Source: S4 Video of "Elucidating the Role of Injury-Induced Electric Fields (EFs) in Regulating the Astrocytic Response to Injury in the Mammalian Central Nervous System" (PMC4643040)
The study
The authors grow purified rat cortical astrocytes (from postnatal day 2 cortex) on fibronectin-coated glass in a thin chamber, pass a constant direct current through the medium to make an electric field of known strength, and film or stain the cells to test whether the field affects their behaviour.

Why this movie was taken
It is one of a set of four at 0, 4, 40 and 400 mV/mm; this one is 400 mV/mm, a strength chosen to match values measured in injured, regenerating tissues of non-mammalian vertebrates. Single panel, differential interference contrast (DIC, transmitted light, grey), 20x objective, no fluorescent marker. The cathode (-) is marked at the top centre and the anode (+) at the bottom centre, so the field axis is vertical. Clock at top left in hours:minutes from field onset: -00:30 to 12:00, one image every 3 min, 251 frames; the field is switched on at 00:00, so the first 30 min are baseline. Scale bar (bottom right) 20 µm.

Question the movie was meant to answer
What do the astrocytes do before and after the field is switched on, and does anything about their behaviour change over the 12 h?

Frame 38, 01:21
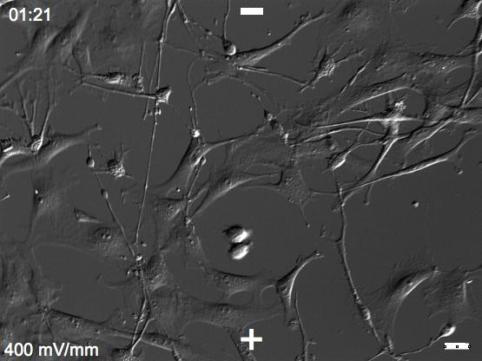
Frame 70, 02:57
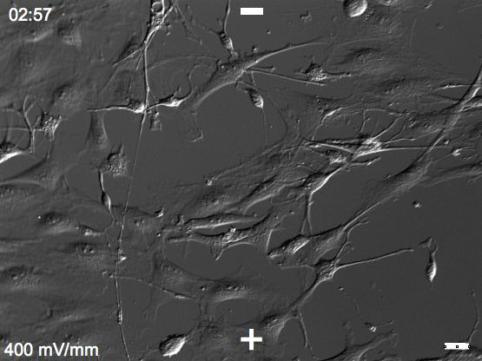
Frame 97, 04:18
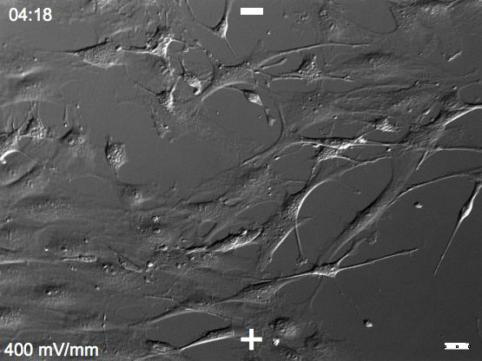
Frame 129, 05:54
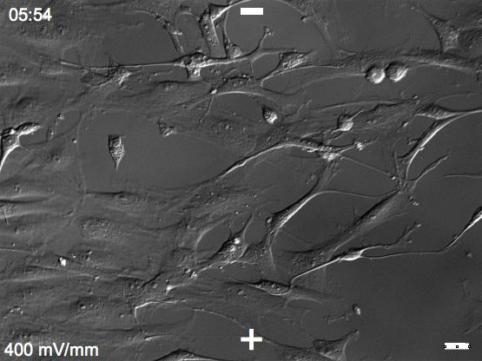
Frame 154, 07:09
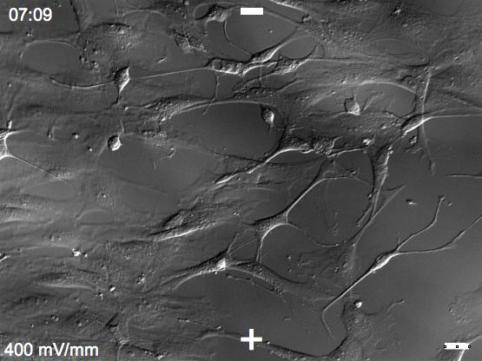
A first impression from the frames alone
Arm loss looks polarised: cathode-facing arms fail as trailing tails while new parallel arms mostly face the anode. Seen: cathode-facing arms or links are lost around 00:33, 02:42, 10:39-10:54 and by 11:15, while anode-facing arms grow at 06:15-08:12, around 09:18, by 10:54 and at 11:36-12:00. This suggests more than general instability of parallel arms: part of the 'alignment' could be ordinary rear retraction of cells moving toward the anode. Exceptions exist: the long process breaks at its anode-side length first (03:12-03:51), and compact and spindle cells withdraw anode-facing tails.

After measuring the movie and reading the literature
Arm tips drift with cells toward the anode
In one film of astrocytes in a strong electric field, 22 of 32 tracked arm tips facing the negative pole drew back and 25 of 34 facing the positive pole advanced, but tips on both sides appeared equally often and lasted equally long, and a film at a weaker field that does not align the cells showed the same pattern.

Three tests the claim needs could not be made: blind scoring of whole arms, replicate films, and the reversed field. What follows rests on one film per field strength and on tracks that are fragments of arms.

The reader saw astrocyte arms facing the cathode fail while arms facing the anode grow, and proposed that part of the perpendicular alignment could be rear retraction. The examples exist: cathode-side links thin, bead and vanish between 10:15 and 11:15, and a long anode arm grows from 10:15 to 12:00. Counter-examples are about as easy to find: anode arms grow and are lost at 02:45-05:00 and after 10:15, and cathode arms are born around 04:30 and 09:00.

Tracking free tips at 400 mV/mm, 22 of 32 cathode-facing tips retract and 25 of 34 anode-facing tips extend (-5.4 v +5.2 px/h, p=0.001), and this survives six tracking settings. Appearances are alike and visible lives do not differ (39 v 42 min, p=0.93). Direction of tip motion is polarised; arm number and persistence are not detectably so.

Tissue moves 4-10 px/h toward the anode over a still stage, enough to account for the direction of tip motion, and no polarised excess remains after subtracting it. Translation is not the full account: anode tips lag the tissue by 5.8 px/h, mainly early (3 of 17 ahead of it, p=0.015). Either they also shorten or the flow is overestimated.

In other films, the 40 mV/mm tips are polarised too (34 of 47 and 35 of 50, p=4e-6), while 0 and 4 mV/mm show no significant polarity. Structure parallel to the field does not fall at 40, but falls from 0.30 to 0.07 at 400. Most of that fall comes before polarity is detectable (37 early tracks, p=0.24). So tail retraction is not sufficient for alignment in these films. Two cautions: the 40 film had less parallel structure to begin with (0.14 v 0.24), and the 4 mV/mm film also lost some, 0.15-0.19 to 0.08-0.10. A cathode-side contribution at 400 is not excluded.

The source paper reports anodal migration at 40 and 400 and alignment at 400 only, and mentions trailing-edge breakdown, but nothing I opened scores arms by side. The nearest other paper, on osteoblast-like cells, shows elongation across the field with protrusion toward the direction of travel. This is mostly migration seen at arm level. Mechanism is untested.

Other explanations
1. Cathode-side failure contributes to alignment at 400 mV/mm (the reader's view). For: several clear cathode-side losses; 22 of 32 cathode tips retract; axis-parallel structure falls. Against: appearances 32 v 34, life p=0.93, no velocity difference among the 37 early tracks (p=0.24), the period when most axis-parallel structure goes; polarised tips without alignment at 40. Fragment lifetimes are a weak test, and p=0.24 with 37 tracks is not proof of equality. 20%.
2. Two-sided shortening of axis-parallel arms early, on top of migration. For: early anode tips lag tissue, 3 of 17 positive, p=0.015, and both medians are negative early. Against: early cathode tips do not lag (12 of 20 positive, p=0.22); flow may be overestimated. 10%.
3. Stage drift, DIC shear or tracking artefact. Against: stationary particle; no polarity at 0 mV/mm; stable over six settings. 5%.

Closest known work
PMC4643040 (source; passages and Figs 4, 5, 6, 8, 9, S1, S2 opened): anodal migration and perpendicular alignment; no arms scored by side.
PMC2702840 (nearest other paper; passages opened): osteoblast-like cells at 5 V/cm elongate perpendicular to the field while forming protrusions on the leading side, cathodal in calvarial and anodal in SaOS-2 cells; it proposes contraction of the cathodal side of SaOS-2. Same: perpendicular shape with a polarised front and rear. Differs: cell type, no arm-tip tracking, no test of whether rear retraction makes the alignment.
PMC3739739 (passages opened): lung cancer cells with anodal electrotaxis and perpendicular electro-alignment named as two responses; no arms measured.
PMC5666257 (passages opened): cathodal migration of neurosphere-derived cells with grooves; not arm turnover.
PMC12193095, PMC3608730, PMC12955868: titles and abstract openings only.
Left as new: side-resolved tip velocities and visible lives in astrocytes at four field strengths, one film each.

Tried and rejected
Raw free-tip counts per frame: 1043 cathode v 1027 anode, no imbalance, but mostly short fragments; in frames 187-251 fewer cathode (103) than anode (157), which leans toward the reader. Segment-length change: -1.1 v +1.3 px/h, leaning toward the reader, too noisy and not tested. Transverse v parallel track life at 400: 36-45 v 39-42 min; the measure does not separate even these, so it cannot fully test the stated refuting condition. Stage drift: rejected. Axis-parallel share as a field-specific marker: weakened by the 4 mV/mm film. A check returned no output and was replaced by checks.

